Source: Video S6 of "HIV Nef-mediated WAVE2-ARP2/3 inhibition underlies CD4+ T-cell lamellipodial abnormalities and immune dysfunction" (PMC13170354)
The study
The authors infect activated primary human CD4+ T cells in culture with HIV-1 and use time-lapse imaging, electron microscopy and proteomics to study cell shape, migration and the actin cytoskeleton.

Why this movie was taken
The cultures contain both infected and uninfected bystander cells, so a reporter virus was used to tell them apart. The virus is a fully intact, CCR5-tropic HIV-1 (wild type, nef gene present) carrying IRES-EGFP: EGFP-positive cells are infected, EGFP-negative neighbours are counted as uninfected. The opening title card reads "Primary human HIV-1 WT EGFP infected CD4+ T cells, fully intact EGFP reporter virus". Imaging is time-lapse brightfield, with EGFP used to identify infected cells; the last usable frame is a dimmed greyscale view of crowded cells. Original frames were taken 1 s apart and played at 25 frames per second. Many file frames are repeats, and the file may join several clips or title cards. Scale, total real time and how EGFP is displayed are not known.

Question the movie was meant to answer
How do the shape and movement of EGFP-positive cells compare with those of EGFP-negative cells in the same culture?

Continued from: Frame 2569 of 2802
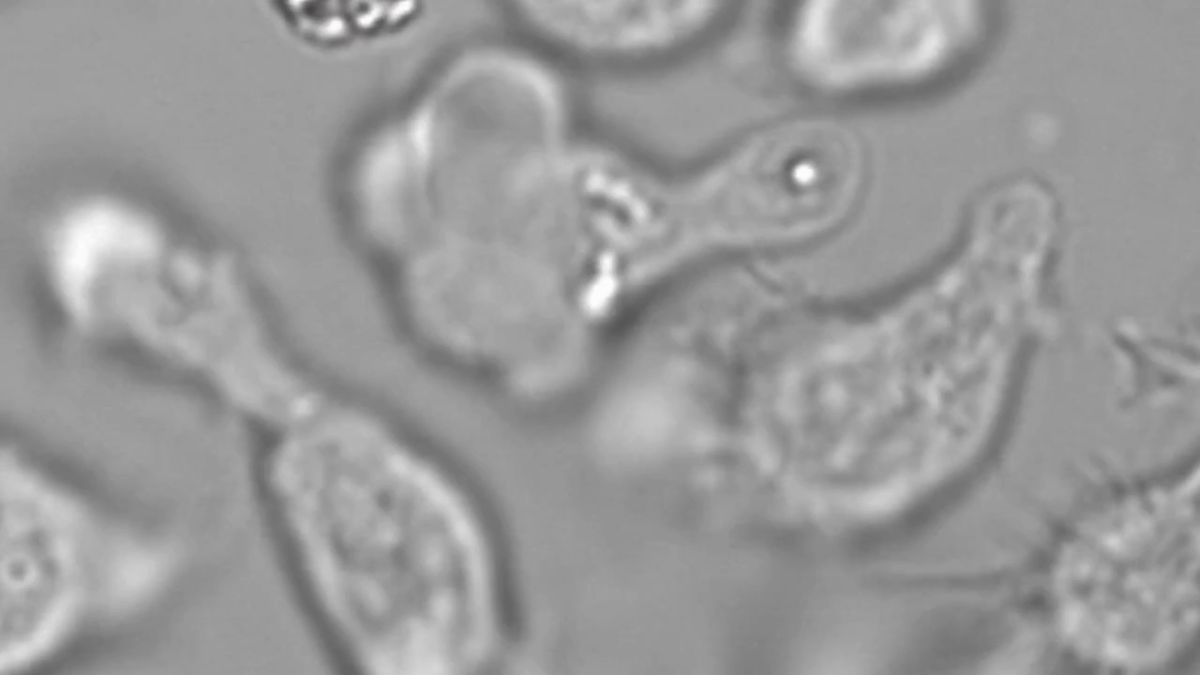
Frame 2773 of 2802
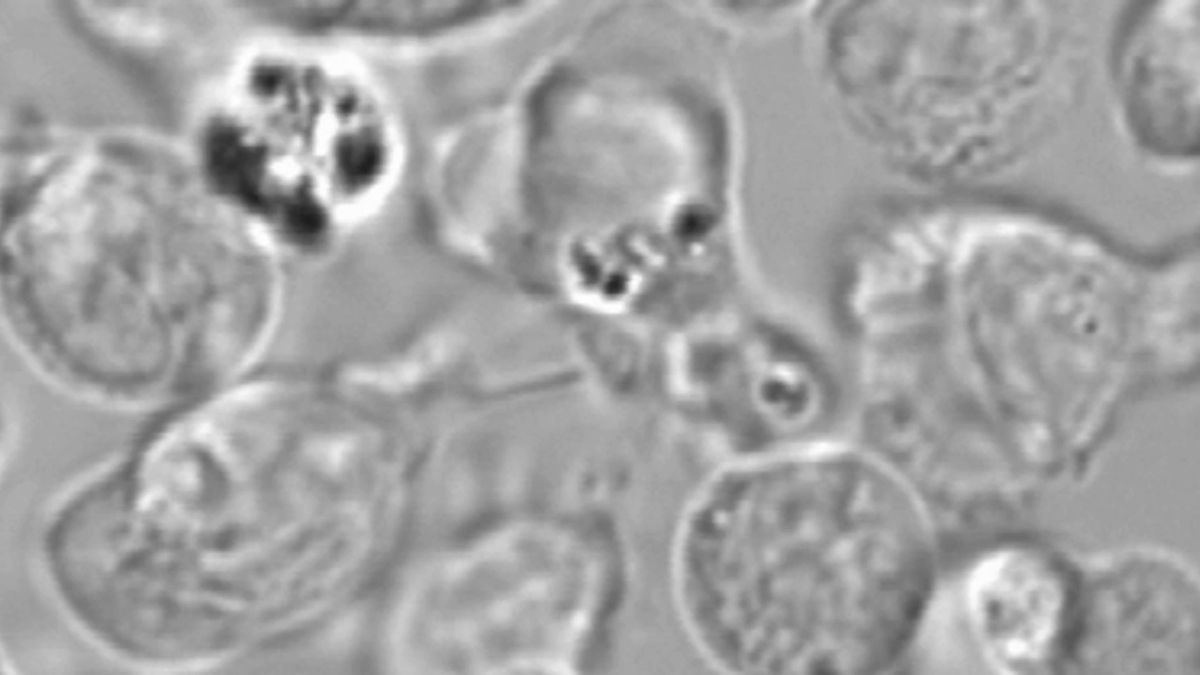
The infected cell, still the enlarged replay, keeps its polarity while its front blebs. Its several lobes merge into a broad, scalloped edge, then give way to a smooth, granule-free cap opposite the stalk. An arc separates cap from body, as expected when membrane is pushed off an older cortex, probably by myosin-driven pressure. New lobes follow at that end, and finally the body swings upright beside a granular dead cell.

These are the same moments in which the wide view showed the cell backing off and then moving about 10 µm body first, so blebs form at the leading side and the knobbed stalk trails like a uropod. The stalk shortens and bends but never merges into the body. Dark vesicles stay clustered at its base; their change from bright to dark is a focus effect.

An EGFP-negative neighbour arriving nearby has a textured, ruffled front, suggesting Arp2/3-driven protrusion instead. In other work, reducing Arp3 in T cells turns the lamellipodial front into balloon-like blebs (PMC7028084), so weakened Arp2/3 activity could explain this infected cell. The movie does not report Arp2/3, and one pair of cells does not prove that HIV-1 is the cause.

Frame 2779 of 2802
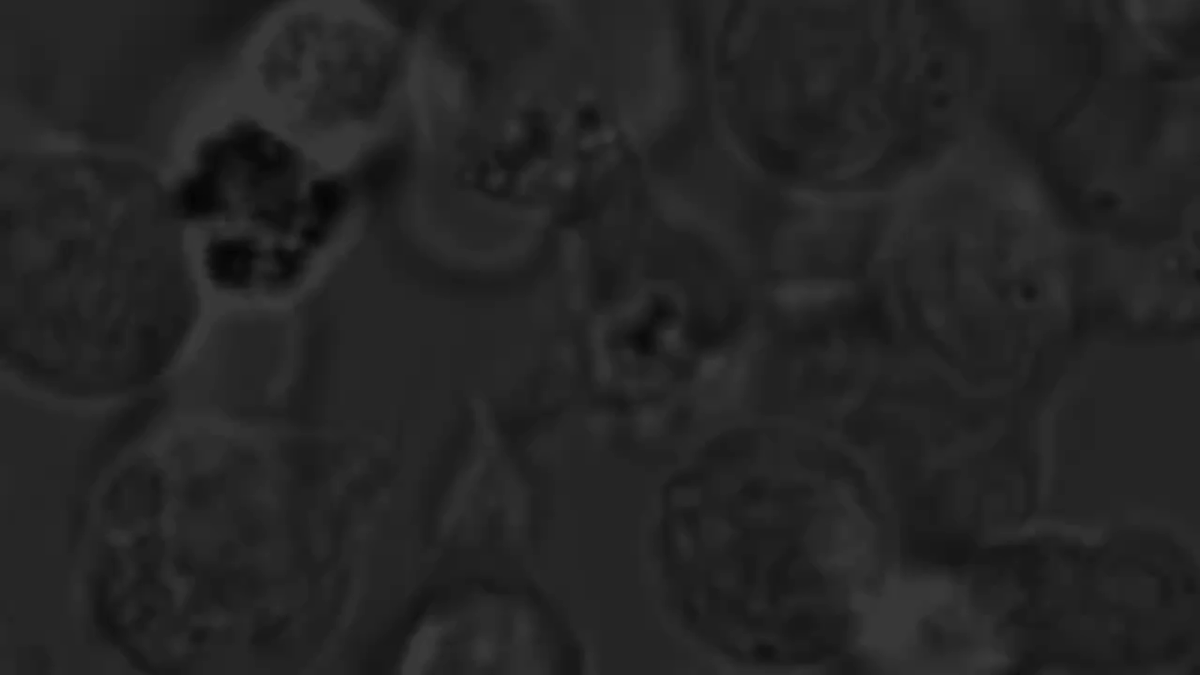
The infected cell keeps its two-part form to the end of the replay, with cytoplasmic pressure still expressed at the body. Its stalk first lengthens and straightens, then bends again, while the dark vesicles stay split between the stalk's base and its knob, so the rear remains tethered but flexible. A smooth, granule-free lobe then bulges beside the stalk's base, probably a bleb driven by myosin II. It points sideways and rearward, so blebs are not strictly confined to the leading side; a single lobe does not overturn the body-first travel seen before.

EGFP-negative neighbours remodel differently. One extends a broad tapered process toward the stalk, then rounds up without it, probably by contraction with working adhesion release. The ruffled neighbour smooths into a lobe, then appears to spread thin veils, more consistent with actin-driven protrusion, though overlapping cells could contribute.

The view is fading out, which dims every cell alike. The infected cell's smooth blebs and persistent stalk, against the bystanders' ruffles and reversible processes, is a real contrast in this field, but it rests on one infected cell.

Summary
Activated CD4+ T cells crawl by pushing out a front, with actin or pressure, while myosin II contracts the rear and adhesions release. EGFP reports viral gene expression, so one culture shows this machinery in infected and bystander cells. Cuts between fields make frame numbers an order, not a continuous clock.

After the title (7–115), one infected structure stayed two-part, its lobed front joined by a thin neck to a vesicle-rich rear, first travelling several cell diameters, then remodelling nearly in place and swinging round (121–1003). Others crawled broad end first with the vesicle-rich tip following (1009–1036, 1327–1591), or formed arms several cell diameters long (1046–1321), one fed with cytoplasm from the body. Later cells kept split, freely moving tails (1597–1711), pinched and relaxed a neck (1711–1885), travelled about 30 µm while drawn out or spiky (1941–2066), or blebbed on several sides (2071–2321). One held a lobed front opposite a knobbed stalk (2326–2561); the final close-up (2566–2781) replays this same EGFP-positive cell, enlarged. Infected cells still protrude, contract and usually carry their rears along; blebbing and overextension of the front are my best interpretation.

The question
Largely answered for shape. EGFP-positive cells show smooth lobes, thin necks and very long arms (1003, 1046–1321, 1891, 2326–2561), whereas EGFP-negative cells are round or compactly polarised, with ruffled fronts and knob-like rears (1327, 1891). Length, tails and uropod-like stalks overlap between the groups, so the front is the better discriminator. Movement is not abolished: several infected cells travel, two by about 30 µm past nearly stationary neighbours (1941–2066), while others make little net progress once field drift is removed (1891–1936, 2121–2216). A speed comparison is not secure. Each acquired image is held for about six file frames; at the stated 1 s spacing, 30 µm in 12 images would be about 150 µm per minute, implausibly fast. At the 11.7 s steps of the clock in one companion clip it would be about 13 µm per minute, so the true interval was probably longer. Few infected cells are shown, perhaps selected. This movie has no nef-deleted or uninfected control, but companion movies do: uninfected cells ruffle and retract a uropod, and nef-deleted infected cells mostly have broad, ruffled or spiky fronts without very long arms.

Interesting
1. Smooth EGFP-filled lobes swell and retract on infected cells (1003, 1711–1891, 2326–2561), while most bystanders ruffle. Infection may shift protrusion from Arp2/3 actin toward pressure-driven blebs; lowering Arp3 does this in other T cells (PMC7028084). Nef is a likely contributor. Moderate confidence; early apoptosis could explain cells blebbing on all sides (2071–2321). Test with live F-actin and membrane markers, blebbistatin, annexin V, and nef-deleted virus.

2. Long arms may be overextended fronts, not stuck rears. One fills from the body (1111–1191), another swings freely (1616–1706), and in a dye-labelled companion clip the nucleus and most mitochondria stay in the round body. Moderate confidence; the two-part cells (121–1003) and small syncytia are less clear, and the sudden EGFP return in one arm (1296–1301) is probably focus. Test with nuclear and uropod markers, 3D imaging and a fusion inhibitor.

3. Dark vesicles gather at the rear or stalk of several infected cells (1003, 1327, 2326–2561), excluding EGFP. They could be lysosomes, lipid droplets or virus-containing compartments. Uninfected cells in a companion movie also carry dark granules in the uropod, so clustering alone is not viral. Test with LysoTracker, a lipid dye, labelled Gag and CD44 or phospho-ERM.

